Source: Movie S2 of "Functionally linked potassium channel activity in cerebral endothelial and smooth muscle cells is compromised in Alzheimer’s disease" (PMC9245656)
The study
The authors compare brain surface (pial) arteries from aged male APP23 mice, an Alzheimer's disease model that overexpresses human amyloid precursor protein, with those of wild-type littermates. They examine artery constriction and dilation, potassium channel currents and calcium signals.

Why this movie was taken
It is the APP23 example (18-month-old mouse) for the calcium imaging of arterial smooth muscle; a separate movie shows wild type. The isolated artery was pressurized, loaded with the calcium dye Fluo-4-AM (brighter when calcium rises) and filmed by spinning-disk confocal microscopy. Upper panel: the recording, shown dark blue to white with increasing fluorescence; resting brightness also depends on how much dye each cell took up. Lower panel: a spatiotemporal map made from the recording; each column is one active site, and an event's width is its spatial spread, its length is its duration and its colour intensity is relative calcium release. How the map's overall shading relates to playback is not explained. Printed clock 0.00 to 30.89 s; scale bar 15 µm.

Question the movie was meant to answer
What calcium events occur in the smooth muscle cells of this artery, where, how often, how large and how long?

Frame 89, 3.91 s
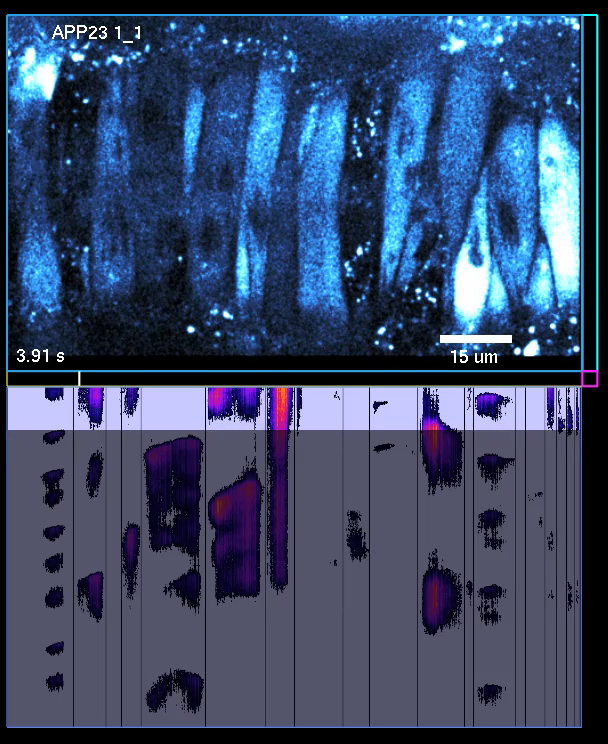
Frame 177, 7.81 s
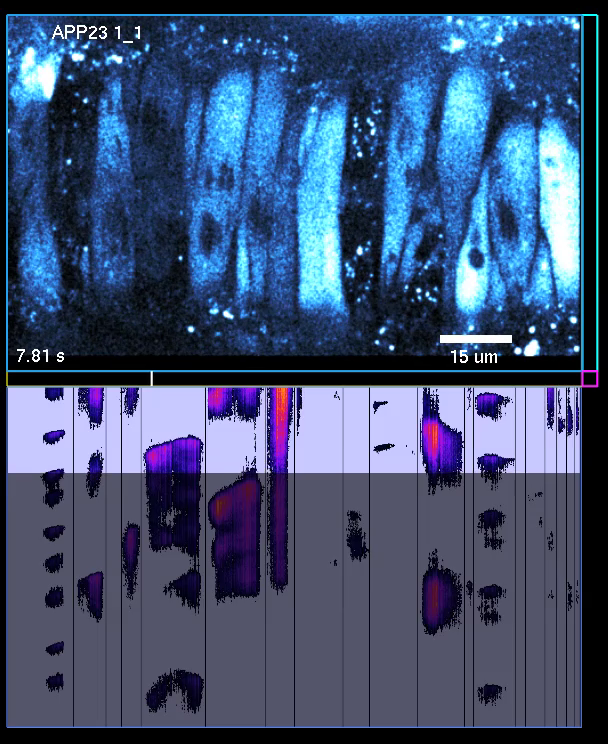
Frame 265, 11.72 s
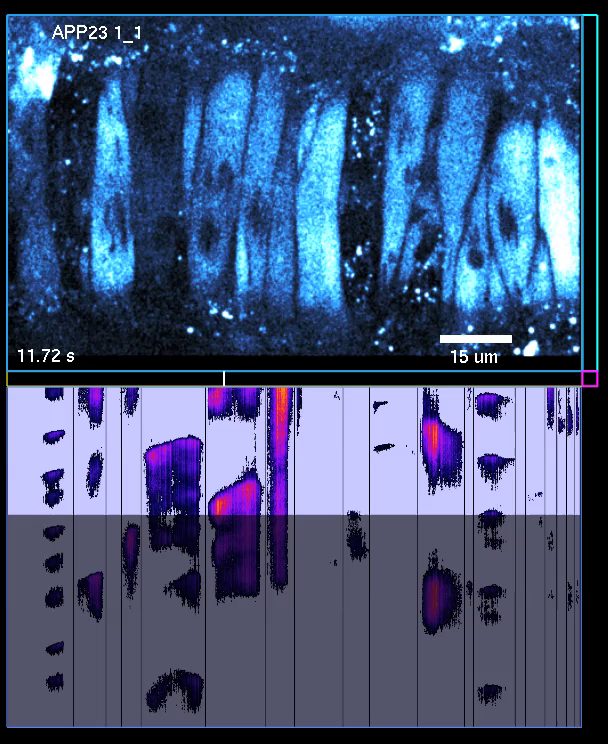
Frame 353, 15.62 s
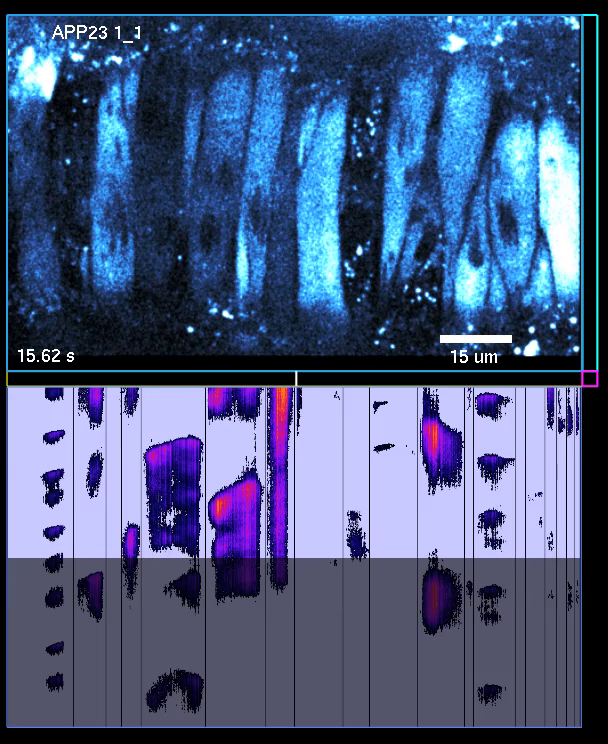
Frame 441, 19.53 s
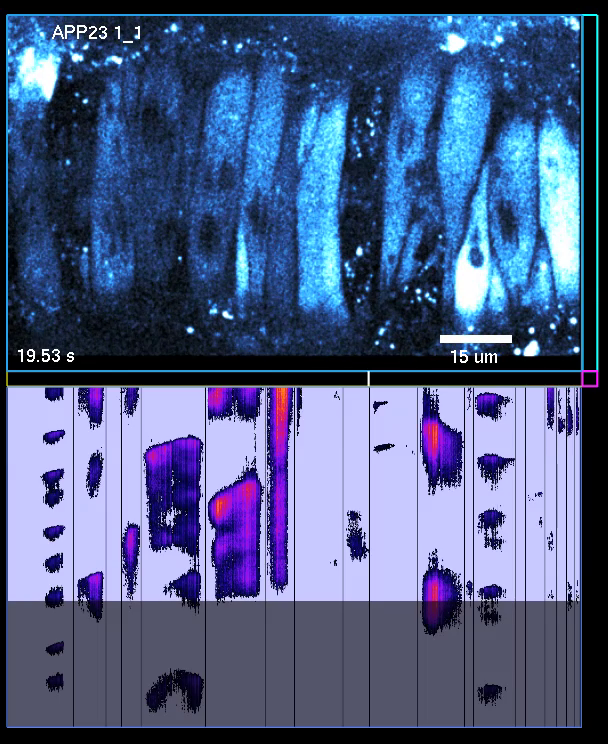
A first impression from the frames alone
The wide, bright cell may be a second regular oscillator that the event map largely misses. Seen: this cell is brighter, mainly in one half, in sheet frames near 1.8, 5.3, 7.8-8.8, 12.3, 20.2, 23.4-23.8 and 28.2 s. Apart from an expected flare near 16.5 s that is not clear in the sheets, the spacing is roughly 3.2-4 s. The two thin slanted map marks match its first two flares in time, so they probably belong to this cell, and nothing comparable is scored later although the frames still show flares. Inference: a steady store-driven oscillator on a high dye or calcium baseline falls below a relative-fluorescence threshold, so published-style event counts would under-report bright cells. Sampling about every 0.9 s makes the period provisional.

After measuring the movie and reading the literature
Bright artery cell pulses repeatedly; event map marks two
One bright muscle cell in this artery brightens with calcium seven clear times in 31 seconds, loosely rather than evenly spaced, while the paper's thresholded event map marks only the first two; why the other five are left out is only partly explained by how the map sets its baseline.

Arterial smooth muscle cells commonly release calcium in repeated waves, each cell on its own schedule. The claim is that one wide, bright cell in this APP23 artery does so and that the event map misses most of it.

The test that matters most went partly against my own explanation. The map scores each pixel against the mean and spread of its dimmest 15% of frames, and I suspected that this cell's deep troughs widen that spread. Replacing it with noise alone rescues only 2 of the 5 unmarked flares (12.5 and 28.0 s); the other three still fall short. Plain relative fluorescence rescues the same two. The raw data and the authors' software, which would settle it, are not available.

What is seen is firm. One cell shows seven clear flares at 1.5, 5.5, 12.5, 17.5, 20.4, 23.7 and 28.0 s and two weak bumps. They are not shared with another bright cell or the background, and drift is under half a pixel. The rhythm is loose, with an interval CV of 0.33, or 0.25 with one bump included; the 4 s autocorrelation is only 0.25. Four of seven flares cover more than half the cell.

Two of seven are marked on the map. The source figure identifies the cell: Fig. 2Bii, the raw-intensity version of the columns, shows bands at the flare times above the nearly empty column in Biii. The paper therefore plots the oscillation, without comment in the passages read. 'Ongoing waves' are already a named class.

Why five are unmarked is inferred. An emulated dim-15% Z-score with one tuned cut sorts 27 of 27 flares in five cells, against 25 of 27 for noise-only scoring or relative fluorescence. The margin is two flares, the cut was tuned, and one marked flare lies exactly on it. The reference spread is 2.65 times the noise prediction here and 2.09 in the mapped oscillator. The overlap in relative amplitude between cells disappears in untransformed display units, so the reader's idea of low relative amplitude remains possible, although the stated rule is not the one used. Most likely both contribute.

In the amyloid-peptide movie, 2 of 3 timing-matched cells lose late cycles and 1 loses none; the two have low reference spread, so trough inflation is not the reason there. Wild type is tentative.

Methods state that maps are illustrative and counts came from separate 3D objects, so no published frequency is shown to be wrong. Store driving is untested. Baseline-dependent event counts are known (PMC8032960), as are repetitive arterial waves (PMC10663617). What remains is one worked example and a caution about reading the map.

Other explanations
1. Reader's version, low relative amplitude on a high baseline: not excluded, ~0.4 as sufficient. It fits 25 of 27 flares in linearised units. In untransformed RGB-sum units it separates this cell's marked (0.49, 0.53) from unmarked flares (0.39-0.46) and from the oscillator's (0.62-0.90) without overlap; the overlap seen in linearised units depends on my display linearisation. Its stated rule is wrong, since the method is a Z-score rather than F/F0.
2. Later flares are smaller and more local: true of 3 of the 5 unmarked flares (18-42% of length); contributes.
3. Shot noise of a bright cell alone: dF/sqrt(F0) would pass all 7 flares, so disfavoured, ~0.05.
4. Display saturation: 1.7% of pixels, ~0.03. 5. Illumination, focus or motion: ~0.02.
6. Marks belong to another cell: ~0.05; Fig. 2Bii's column above the marks has bright bands at this cell's flare times.
7. Store-driven versus voltage-driven oscillation: untested; cannot tell.

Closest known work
Nearest: PMC8032960 (opened), neuronal and astrocyte Ca2+ imaging: choice of F0 and threshold, including 2.5 baseline SD and a minimal-F0 window, changes event fractions up to 7-fold and misses events. Left as new: one worked instance in arterial smooth muscle under a dimmest-15% Z-score.
PMC9245656 (source, opened): plots the oscillation, no comment on missed cycles.
PMC10663617 (opened): ~9 waves per cell per min in 80% of mesenteric smooth muscle cells at 60 mmHg; same kind of repetitive wave (7 in 30.9 s here, ~14 per min), different artery and an F/F0 > 1.1 rule.
PMC10433456 (opened): same group, same Z-score and wave definition; no mention of this bias in the passages read.
PMC8294755 (id recalled for Longden 2021, the cited method): not available, so unchecked.

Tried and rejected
Illumination, focus, drift; strict periodicity (CV 0.25-0.33); saturation; trough inflation as the full explanation (recovers 2 of 5); shot-noise rule (passes all 7); a stable wave direction (half-rise order varies between flares); emulation at nominal z = 2.5, which in movie units merges cycles into 4 long events; locking to the left neighbour (r=0.32, peaks before and after). My first draft gave trough inflation ~75%; a check lowered it.

